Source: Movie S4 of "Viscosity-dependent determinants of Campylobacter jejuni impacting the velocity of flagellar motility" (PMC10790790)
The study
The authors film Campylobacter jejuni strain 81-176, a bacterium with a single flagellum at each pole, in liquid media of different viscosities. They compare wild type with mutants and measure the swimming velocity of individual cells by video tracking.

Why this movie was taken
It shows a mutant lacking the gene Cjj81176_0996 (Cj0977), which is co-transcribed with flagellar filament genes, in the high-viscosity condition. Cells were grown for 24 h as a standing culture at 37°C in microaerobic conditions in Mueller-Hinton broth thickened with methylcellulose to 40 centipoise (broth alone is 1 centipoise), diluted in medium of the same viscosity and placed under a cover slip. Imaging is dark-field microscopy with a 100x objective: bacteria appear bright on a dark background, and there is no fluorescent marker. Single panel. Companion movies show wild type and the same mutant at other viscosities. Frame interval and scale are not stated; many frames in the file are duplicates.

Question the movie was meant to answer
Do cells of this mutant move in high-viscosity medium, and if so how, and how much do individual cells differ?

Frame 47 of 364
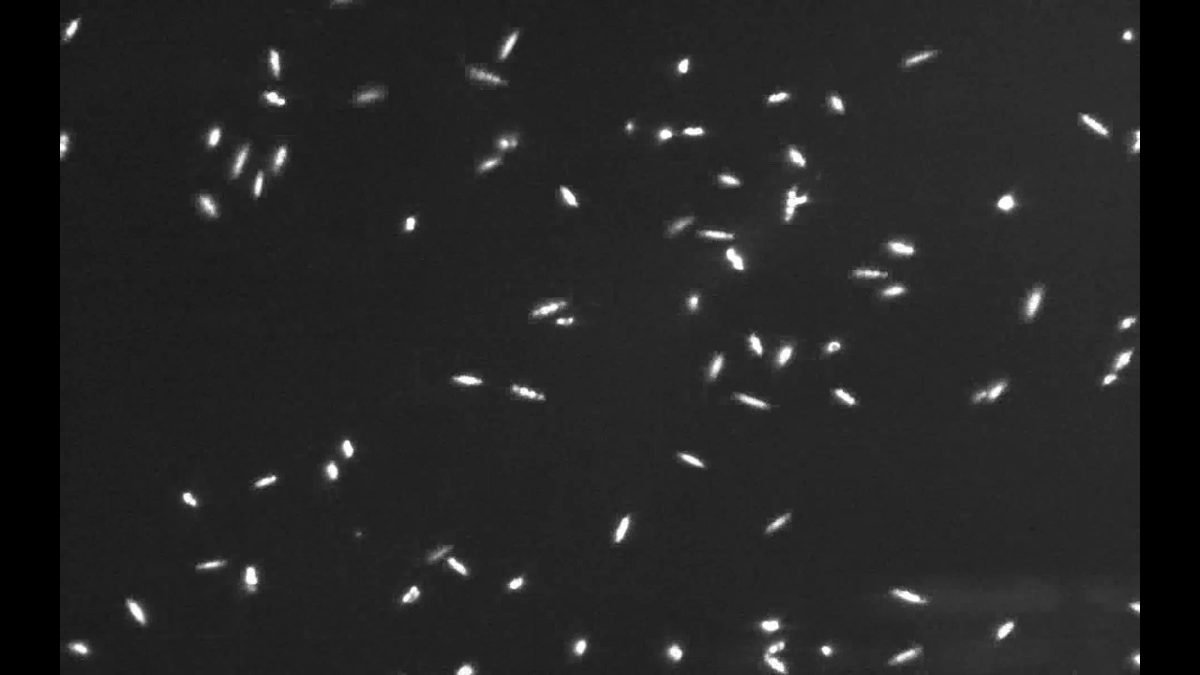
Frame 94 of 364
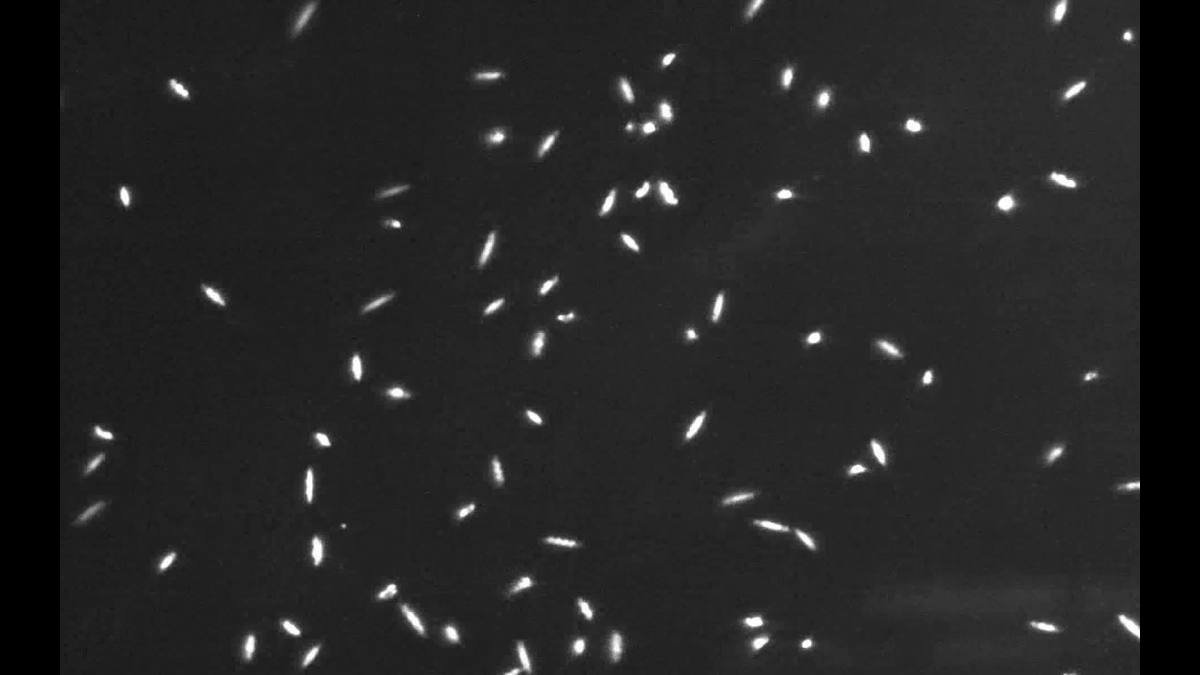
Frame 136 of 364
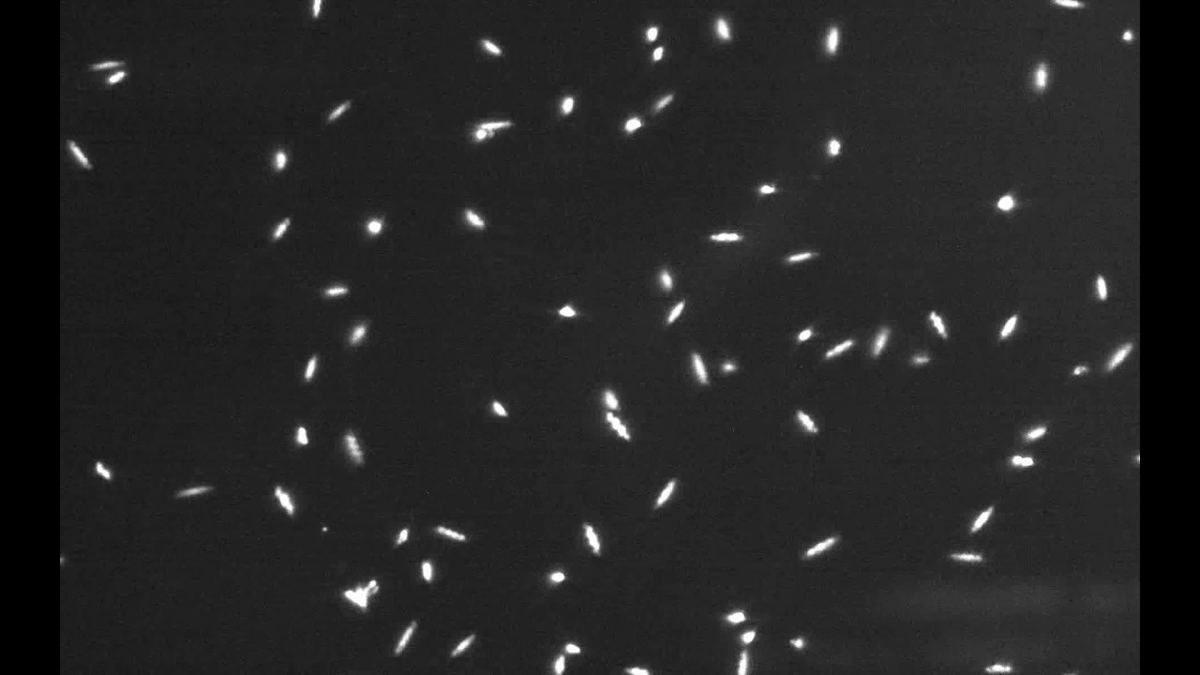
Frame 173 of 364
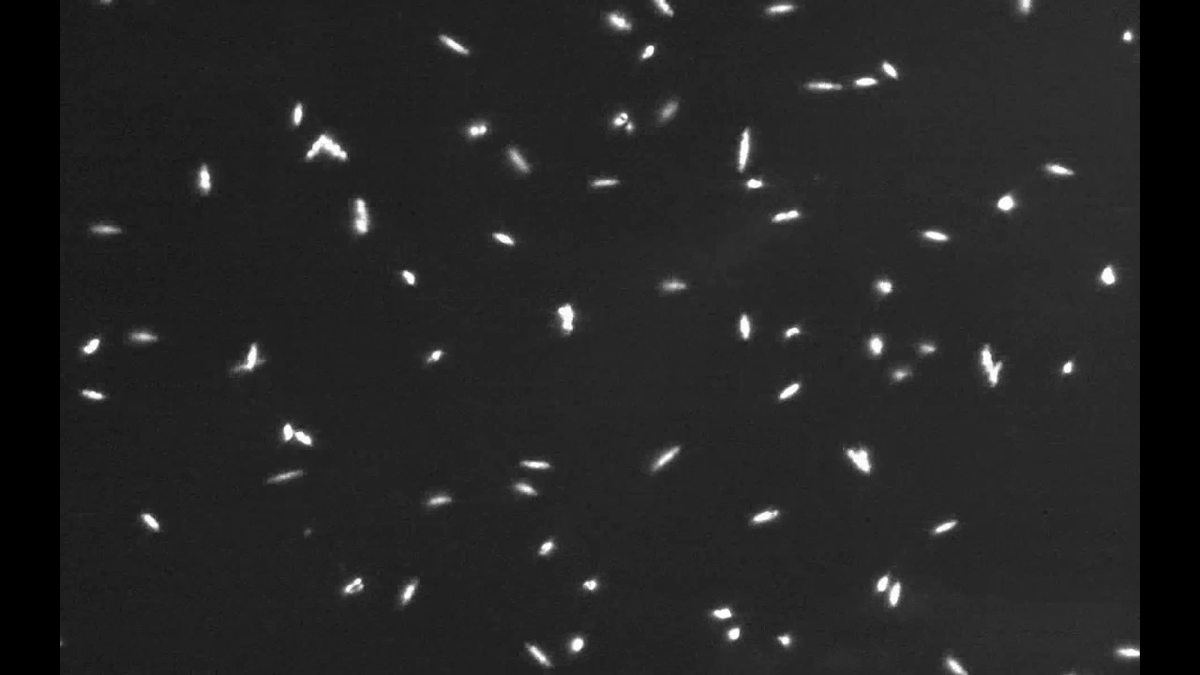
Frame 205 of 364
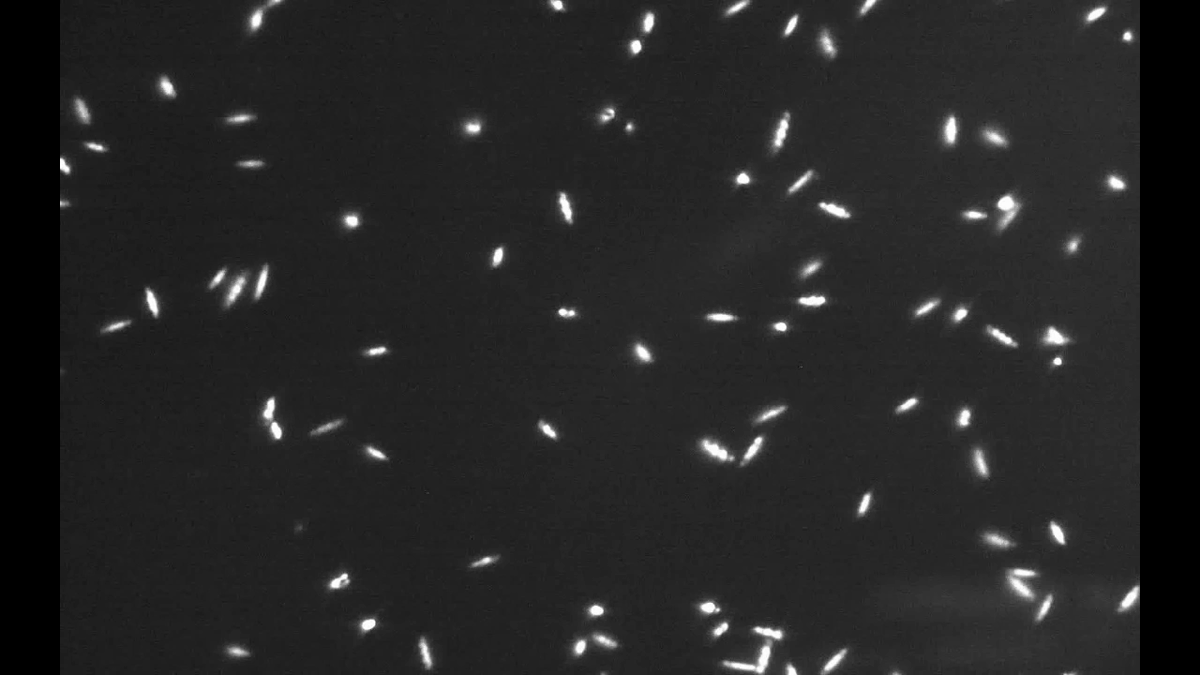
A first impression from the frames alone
A barely moving compact cell speeds up roughly tenfold along one smooth arc. Followed through the sampled frames, this cell creeps for about 60 frames, then bends its path and covers more ground in each later interval, ending near ten times its starting pace. By then it moves opposite to the drift of the ring-like cell, so flow cannot carry it. The notes describe parts of this track (off-drift motion, later doubling of pace) but not one progressive spin-up. Possible causes are gradual motor recruitment under load, known for stators in other bacteria, a polar filament coming free, or release from drag near the glass. If real, the immobile fraction includes cells that can recover, so non-swimming is partly a state and not a fixed type.

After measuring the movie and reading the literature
One swimming cell pauses, then swims off again
One small bacterium that seemed to wake from near-immobility was probably already swimming when the movie began; it almost stopped for about a quarter of the film, changed focus, and then swam off again in two speed steps.

What could not be tested comes first. No flagellum is visible, depth is known only from blur, and another cell crosses the track at frames 86-88 just as focus changes. So the cause is untested, and the identity of the cell across that crossing is likely but not proved.

What is seen: one small compact cell creeps at about 0.9 px per unique frame in frames 34-79, almost halts (0.11) at 103-119, and reaches about 11.5 px near frame 175 on a smooth arc. Automatic trackers support the link in frames 1-154 and from 100 to 190. Other slow objects reach at most 1.74 px, so flow cannot explain the fast phase. It could explain the speed of the creep.

The story attached to it needs correcting. In frames 1-28, before the first reader's window, the cell was already swimming at 6-7 px. If it is one cell, it is a swimmer that paused, not an immobile cell that recovered. Nor is the restart a gradual spin-up: segments of 0.8, 5.2 and 11.2 px fit far better than smooth ramps (rmse 1.8 against about 5 px), and the cell then slows to 8-9.

At the end of the pause it is sharp and holds still while free objects drift past, changes shape as if turning, then blurs as it leaves. That suggests temporary contact followed by departure. Against this, most of the creep is out of focus, the cell is also sharp while swimming in frames 1-10, and the second step has no focus change (after frame 130, rho 0.14). Tilt may add to the change in speed.

How common is it? One full cycle, among 49 long slow tracks in this movie. A second cell shows swimming then stopping. In three other movies there was no verified full cycle (WT 0 of 15; ΔvidA 1 cP 1 of 45 with slowing only; ΔvidA ΔvidB 4 of 23 candidates, none verified, one not viewed). The tracker loses fast cells, so rarity is not established, and nothing here separates mutant from wild type.

Figs 1 and 3 and the supplement text of the source paper show one velocity per cell or population means; other figures were not opened. Stops followed by new runs are published for C. jejuni with labelled flagella (PMC7332011). Stator recruitment is poorly supported; a second flagellum engaging remains a guess from one cell. This is a modest case of a known behaviour.

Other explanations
Probabilities overlap, since some can act together.
1. Swap at frames 86-88 (about 0.2). For: overlap, with the focus of both objects changing within about one unique frame. Against: the later sharp form matches frames 1-10 in size (about 220-230 against 196-215 px) and integrated light (about 22-23k against 22k); the passer is longer. The passer's light was not measured. If true, the earlier swimming belongs to another cell, but the object after frame 88 still goes from 0.1 to 11.
2. Tilt or projection (contributor about 0.3, main cause about 0.1). For: major axis grows from about 15 to 22 px, minor from about 12.5 to 14.7. Against: the halt stays sharp for over 10 unique frames. Motion blur and defocus could also lengthen the image.
3. Passive flow: for the fast phase under 0.03, since slow objects reach at most 1.74 px/uf. For the creep in frames 34-79 it is possible; direction (down) differs from the common leftward drift, but local flow was not measured.
4. Gradual stator recruitment (about 0.03). Against: stepped rise, prior swimming; the source paper says scaffolded C. jejuni motors may keep full occupancy.
5. Second flagellum engaging or wrapping at the second step (about 0.1). For: speed ratio about 2.15; paralysed single flagella and faster two-motor swimming are published. Against: no filament visible, n=1.
6. Nudge by passing cells (about 0.1). Neighbours pass at 124, 146 and 151-154, but one lies within 30 px in 20% of frames.

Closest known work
Nearest: PMC7332011 (passages opened): C. jejuni 81-176 with labelled flagella; the cell stops when motors switch, then runs again; straight-cell Δpgp1 mutants run-pause-run; occasional cells have one paralysed flagellum; two motors are faster than one. Same: species, strain background, stop then resume. What is left as new: one unlabelled ΔvidA cell at 40 cP with a pause of about a quarter of the film, focus changes and a two-step restart; the published stops are shown in clips of about a second.
PMC9198570 (abstract only): Rhodobacter sphaeroides stops, reorients and restarts; different motor and species.
PMC7326100 (abstract only): jammed E. coli stop and escape by reversal; different setting.
PMC10790790 (passages opened): same movie; one velocity per cell.

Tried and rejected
Passive flow for the fast phase: rejected; for the creep it was not excluded. Smooth ramp against piecewise speeds (a check failed on syntax): ramp rejected. First motion plots used too strict an edge rule and gave false flat speeds; redone in a check. Swap tested by size and light: less likely, not excluded. Base-rate screen in four movies, with most candidates viewed; track 153 in ΔvidA ΔvidB and track 80 in ΔvidA 1 cP were not viewed. A focus link for the second step was not found. Sharpness of slow against fast objects did not show which plane is the glass.

